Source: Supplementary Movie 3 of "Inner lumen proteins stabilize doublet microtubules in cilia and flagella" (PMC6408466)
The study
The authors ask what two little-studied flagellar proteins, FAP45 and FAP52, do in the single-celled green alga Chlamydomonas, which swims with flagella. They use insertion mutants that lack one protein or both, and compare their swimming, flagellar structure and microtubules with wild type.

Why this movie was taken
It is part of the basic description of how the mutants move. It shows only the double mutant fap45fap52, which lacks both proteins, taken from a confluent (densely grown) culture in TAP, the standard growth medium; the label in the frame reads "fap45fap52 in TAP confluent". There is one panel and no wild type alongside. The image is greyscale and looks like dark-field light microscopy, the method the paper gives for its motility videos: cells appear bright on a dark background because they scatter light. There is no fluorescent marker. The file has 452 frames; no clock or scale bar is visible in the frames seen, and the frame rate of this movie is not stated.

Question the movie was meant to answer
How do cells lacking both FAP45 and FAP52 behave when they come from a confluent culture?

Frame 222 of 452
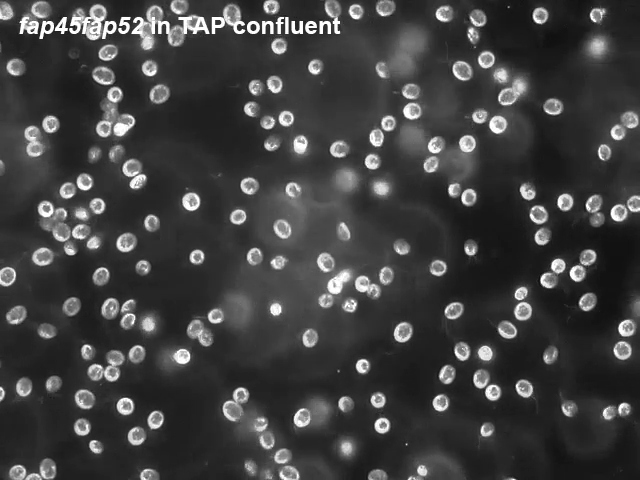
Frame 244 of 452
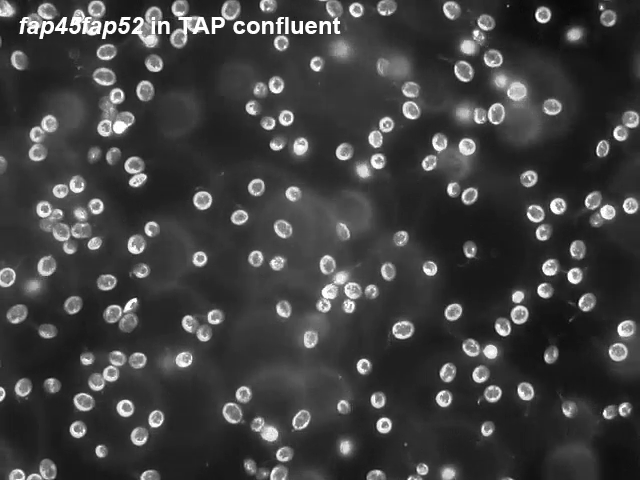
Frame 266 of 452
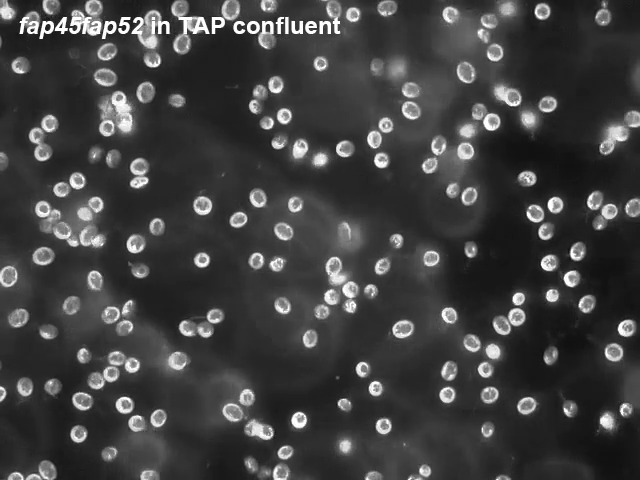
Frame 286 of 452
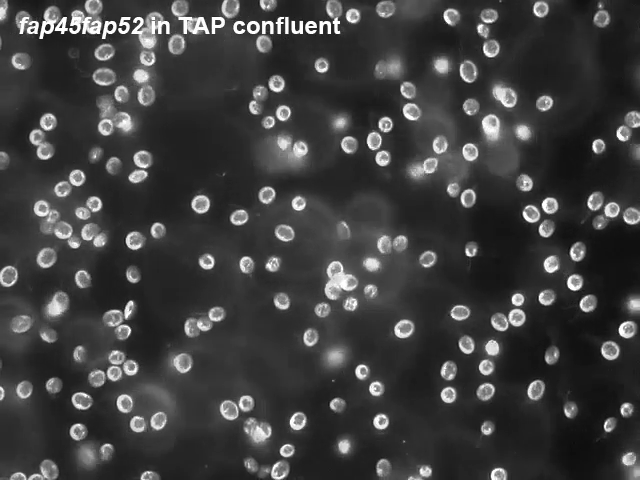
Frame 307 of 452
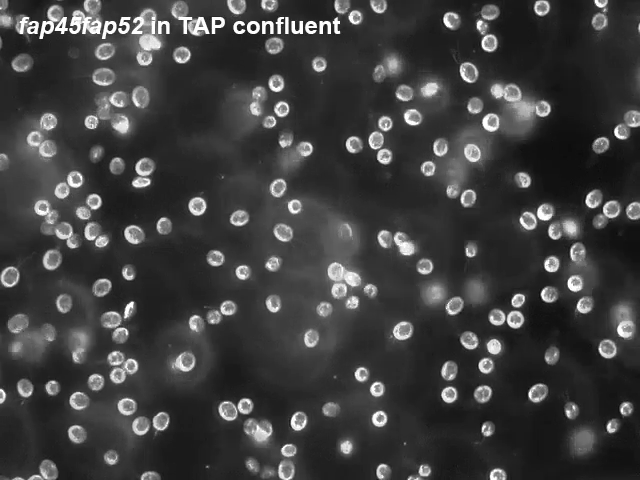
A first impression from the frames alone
Residents become arranged in files and columns late in the movie. Frames: several residents that begin as scattered cells or loose groups lie in single file by about frames 373–405. Examples are a diagonal file of four cells, a column at left built partly by an arriving cell, and a loose column near the top centre. The earlier notes describe separate local rearrangements, not a field-wide tendency. Inference: resting flagella could catch and hold passing cells, or glass adhesion or recirculating flow could line cells up. The eye finds lines easily in dense fields, so chance must be excluded.

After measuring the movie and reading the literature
Rows of stalled algae match chance
Rows of stalled algal cells do appear late in this one movie, but 21 of the 43 longer-lived rows began in the first half, and a computer crowd of randomly jostling, non-sticky discs makes rows about as often and for about as long.

When cells lacking FAP45 and FAP52 come from a dense culture, most lie stalled in one layer while others swim past. The first reader saw stalled cells fall into single file late in the movie and asked whether flagella, glass or flow line them up, warning that chance must be excluded. It cannot be: chance suffices. The decisive control, confluent wild type, is missing, so nothing follows about genotype.

The files are real but temporary. The diagonal one condenses from a loose group near frame 200, holds four cells in line at 373-412 and is two pairs by 438. The left and top-centre columns also partly dissolve by 451.

Nor are they special to late times. Among about 150 sharp cells, the straight fraction of neighbouring triples stays near 0.17 without trend, no higher than in random fields of equal density or matched pair distances. Planted files are detected. File membership does rise late, with neighbour number. Against matched fields, frame 405 stands out (p = 0.018) under one of five settings; 395 and 415 do not. Of 43 files lasting at least 8 frames, 21 began in the first half and 22 in the second.

The stalled cells are restless: 70 of 102 moved more than a diameter. Simulated non-sticky discs with fitted steps make 59 +/- 11 files against 74 seen (P = 0.10), with similar lives and a late rise within their spread. The simulation moves too little over long times, which should lengthen its files' lives; that limits the lifetime comparison.

One result goes against pure independence. Of 16 touching pairs, 9 were together at frame 210, against 4.1 in the simulation and 5.0 when each cell keeps its own steps (P = 0.012, one of five times). Displacements of close neighbours are correlated, fading within about three cell widths, so a field-wide stream is unlikely. Neighbours are therefore somewhat coupled, by contact or by shared local fluid motion; the movie cannot say which. By frame 440 only 2 of 16 pairs remain, as expected by chance. Coupled pairs are not aligned rows. Slow gathering remains possible (1.10-fold, interval 0.88-1.34).

The paper reports only that non-motile cells accumulate in confluent culture; Fig. 1 and Supplementary Fig. 3 show nothing on arrangement. Swimming Chlamydomonas are known to stir beads; that swimmers jostle these cells is inference. The finding is a pattern picked out by eye in a crowded, moving layer.

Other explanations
1. Flagella or sticky contacts hold cells IN LINE (about 5%). For: the pair persistence above; several pairs travelled over a diameter together (e.g. 23 and 28 px, direction cosine 0.92). Against: no straightness excess; file lives not longer than simulated; 2 of 16 initial pairs remain at frame 440, 2.4-2.6 expected. Weak pair sticking WITHOUT alignment is open: shared local fluid motion would look the same, and flagellar links are not resolved.

2. Recirculating flow lines cells up (about 1%). Displacement correlation falls from 0.36 (<25 px) to 0.10 (25-40 px), 0.02 (40-70 px) and zero beyond: local coupling, not a field-wide stream.

3. Slow gathering into clumps, with lines as by-product (about 6%). Neighbours per cell rise 1.15 to 1.32; density-corrected 1.10x, block-bootstrap 95% interval 0.88-1.34. In the 102 persistent cells, touching pairs go 16 to 17. Rejected bright early clumps may bias the rise.

4. Drift, splice or focus artefact: not supported for three named files, followed cell by cell.

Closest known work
PMC4992151 (opened, passages), the nearest: swimming Chlamydomonas enhance diffusion of passive micro-particles, with jumps by entrainment. Same: objects moved about among swimmers. Differs: 1 um beads, not stalled cells; no file statistics; the cause of movement here is untested. Nothing about rows is left as new.
PMC7759384 (opened, passages): flagella-mediated surface adhesion; passages returned do not describe files.
PMC3679542 (search opening only): gliding by flagellar surface motility, a possible source of resident movement.
PMC10179368 (search opening only): palmelloids and aggregation under high light, not separate cells in rows.
PMC6408466 (source): accumulation of non-motile cells, no arrangement.

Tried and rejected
First blob detector sat off-centre and picked up the label; replaced. The rise in 4+ file membership (Spearman 0.53) ignores frame-to-frame dependence and follows neighbour number. The frame-405 peak did not hold under other settings. Shared flow rejected. Memoryless discs replaced by discs with slow persistence, still too slow at long times; own-step null added for pairs. Movie 9 tried as immotile comparison.

